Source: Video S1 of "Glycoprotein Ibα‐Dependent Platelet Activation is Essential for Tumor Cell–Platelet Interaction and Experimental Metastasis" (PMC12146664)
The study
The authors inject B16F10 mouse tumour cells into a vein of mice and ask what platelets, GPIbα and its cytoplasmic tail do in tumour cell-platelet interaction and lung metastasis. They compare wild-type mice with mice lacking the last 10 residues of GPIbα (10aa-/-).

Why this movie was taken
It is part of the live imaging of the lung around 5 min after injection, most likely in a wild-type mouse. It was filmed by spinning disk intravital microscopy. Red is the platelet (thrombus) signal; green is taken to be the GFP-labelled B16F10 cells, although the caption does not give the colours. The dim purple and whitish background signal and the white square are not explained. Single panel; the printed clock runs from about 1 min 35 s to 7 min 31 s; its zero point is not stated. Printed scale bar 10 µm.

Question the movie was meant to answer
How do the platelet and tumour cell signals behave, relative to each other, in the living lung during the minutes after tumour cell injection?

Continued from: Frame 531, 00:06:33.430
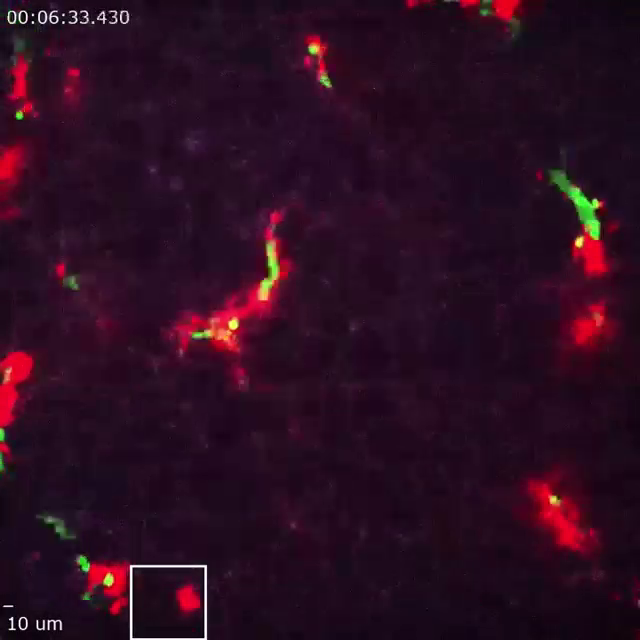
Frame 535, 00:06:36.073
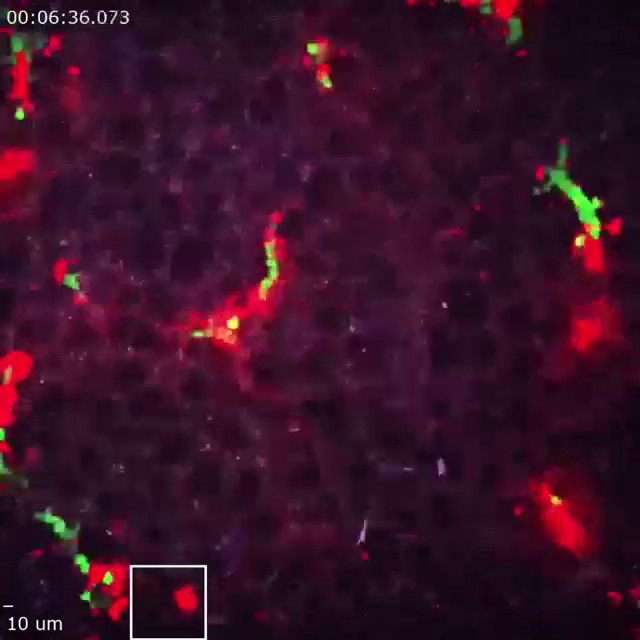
The tumour cells remain wedged and the platelet aggregates around them persist at both depths. The isolated cell, the lower-left string and most of the right-hand string disappear at 6:34 and return to their vessels by 6:36, while the central string stays between its platelets: breathing again, not detachment.

The boxed aggregate stays compact and bright throughout, with almost the same area before and after the shift, so it is now a densely packed clump rather than a diffuse patch brought into focus.

The aggregate below the right-hand string keeps its new size. Its pale spot disappears as the outer cells return, which fits a tumour fragment lying at another depth inside it. The isolated cell's cap persists at 6:34 without the cell in view. One elongated platelet speck in the mesh left of the right-hand string keeps its place from 6:34 to 6:36, so it is at least briefly held; others do not match up.

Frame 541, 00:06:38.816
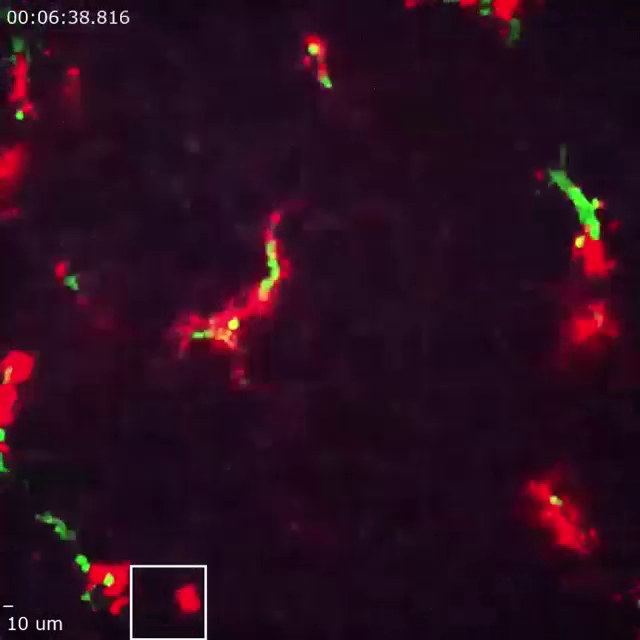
The boxed aggregate is growing, not merely coming into focus. At 6:37 the isolated tumour cell and right-hand fork are fully in view and most of the central string is gone, the same combination as at 6:11; the aggregate now covers about three quarters more area than it did then and is much brighter, and it remains so at 6:38. It still shows no tumour partner.

The tumour cells remain wedged: the central string returns at 6:38 as the outer cells dim, and the spot inside the lower-right platelet mass reappears with it. A faint pale spot also returns within the enlarged platelet aggregate below the right-hand string, which fits its suspected tumour core.

Platelets keep their cap on the isolated cell. Around the central fork they extend short arms, probably along branching capillaries, though sharper focus rather than growth may reveal these.

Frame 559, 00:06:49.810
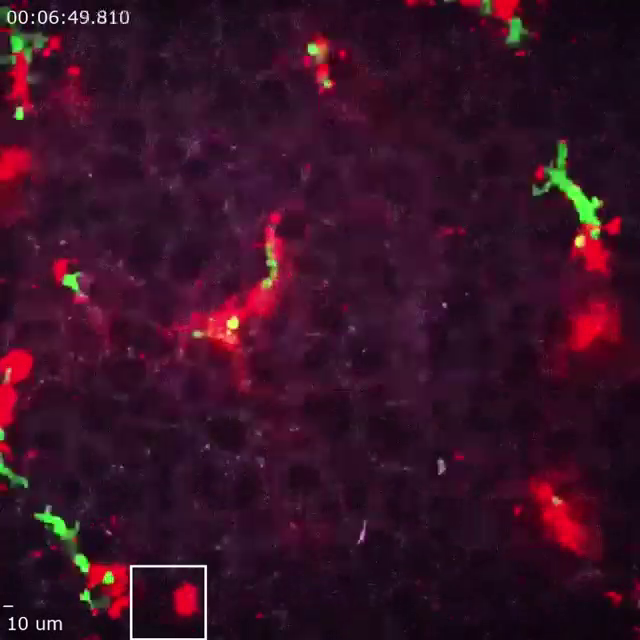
Platelets now hold the isolated tumour cell at both ends. The main cap persists, and a small patch at the opposite tip, steady since about 6:10, is visible at 6:41 and 6:48, when the cell itself is out of plane, and again now. Capture here is sparse but no longer one-sided.

Platelet growth continues at two other sites. The boxed aggregate has gained about a quarter in area since 6:38 and stays compact at every depth, with no visible tumour partner. The aggregate below the right-hand string has also enlarged again; no clear pale spot appears in it at 6:41 or 6:48, when outer cells are dim, so its suspected tumour core must occupy only a narrow depth, if it is one.

The tumour cells stay wedged. The isolated cell and right-hand fork fade at 6:41 and 6:48 and return each time, while the platelets at the upper fork remain. A platelet streak left of the right-hand string recurs in place from 6:41 to now, so those platelets are probably adherent.

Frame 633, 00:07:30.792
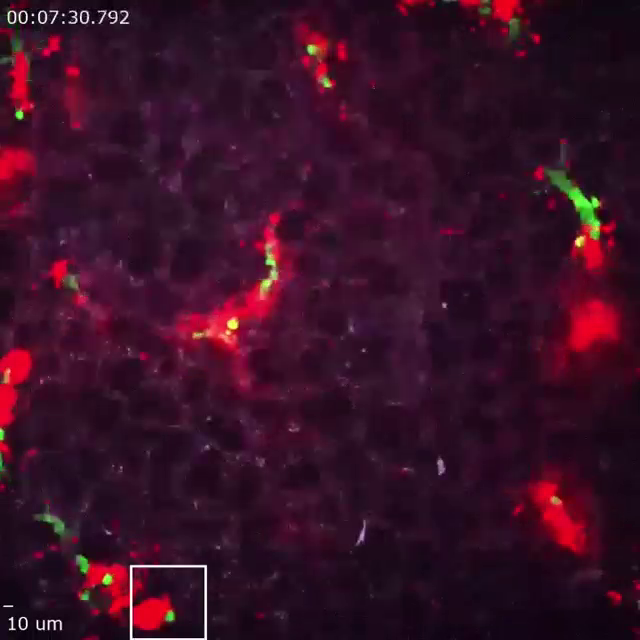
The boxed aggregate grew until it broke loose, then slid presumably downstream and lodged beside the lower-left platelet and tumour mass. It widened from about 670 µm² at 6:49 to over 1,000 at 7:03 while its centre began to creep. It then elongated and moved, seen part-way at 7:06 and 7:07, and stopped by 7:08, about 35 µm from its start. Growth probably raised the drag until attachments failed, and the occupied vessel caught the clump, as with the two earlier slides into the left-edge mass. It stops growing once lodged.

A small tumour spot marks the clump's trailing side, faintly from 7:07 while it was still moving and clearly at 7:15, 7:23 and now. None was seen at the old site, but appearance during the slide suggests that a hidden fragment travelled with it.

The other tumour cells stay wedged through depth shifts, and the isolated cell keeps its cap and tip contact. Platelets below the right-hand string continue to accumulate. The streak left of that string still recurs in place.

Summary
B16F10 cells lodge in lung capillaries, and circulating platelets are captured onto and beside them. At 1:35 the tumour cells already form branched strings with small platelet patches. These keep their vessels to 7:30; their repeated fading and return is best explained by breathing moving them through the optical plane, not clearance. Platelet area rises throughout: fast until about 3:07, slower to about 5:00, then faster again as new sites grow. Early on, aggregates bridge two central tumour pieces, fill left-edge vessels and spread around a lower-right fragment; after 6:20 the aggregate below the right-hand string more than triples. Three clumps grow in place and then slide as units over 25 to 35 µm, at about 2:52, 4:14 and 7:07, each lodging against platelets beside tumour material. The isolated cell has only brief or small contacts until a platelet cap forms from about 4:46, with a steady contact at its opposite tip from about 6:10. Platelet adhesion and activation probably drive this growth, but neither receptors, activation nor flow is visible.

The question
The movie answers much of it. Tumour signal stays in place while platelet signal accumulates around it, so many platelets join after arrest. Comparing 1:35, 3:07 and 6:12, when the isolated cell and right-hand fork are in view, shows this best. The relationship is close but uneven: some cells gain large aggregates early, the isolated one late and sparsely, and apparently tumour-free clumps may hide tumour fragments. In five other recordings from the study, aggregates already present change comparatively little over about five minutes, so this movie seems to catch thrombi while they form. In other work, platelet-bound melanoma aggregates are trapped in mouse lung, and arrest depends on platelet GPIIb (PMC5333841). Depth shifts prevent reliable volume measurements, and the first contacts precede the movie. With one movie of probable wild-type genotype and unconfirmed time after injection, it cannot show what GPIbα or its tail contributes, or whether platelets help metastasis.

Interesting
1. Platelet clumps enlarge, slide as units and lodge against occupied vessels, three times. Thrombi therefore grow by catching emboli as well as single platelets. Confidence is high for the slides, which are seen part-way, and moderate for the cause: drag may exceed adhesion as a clump grows. Photoconverted platelets, a plasma flow tracer and weakened platelet adhesion would test it.

2. The isolated cell gains platelets late and mainly at its ends, after losing a brief tip contact near 2:40. From 5:47 it also changes from a teardrop to a forked outline, and its visible area falls by about a quarter, far more than the right-hand string's. Flow access, exposed matrix or von Willebrand factor activated by flow (PMC5567343) might decide where platelets bind. The delay is fairly secure, its cause a guess. Flow mapping, von Willebrand factor labelling and GPIbα blockade across many cells could separate these.

3. Two of the three sliding clumps carry a small tumour piece, one seen before the slide and one during it. Fragments shed by arrested cells, as described in other work, might seed and travel with thrombi. Confidence is moderate that tumour material moves with the platelets, low that it is a shed fragment, since a spot may be a slice through a whole cell. Membrane and nuclear labels with depth stacks would distinguish these.

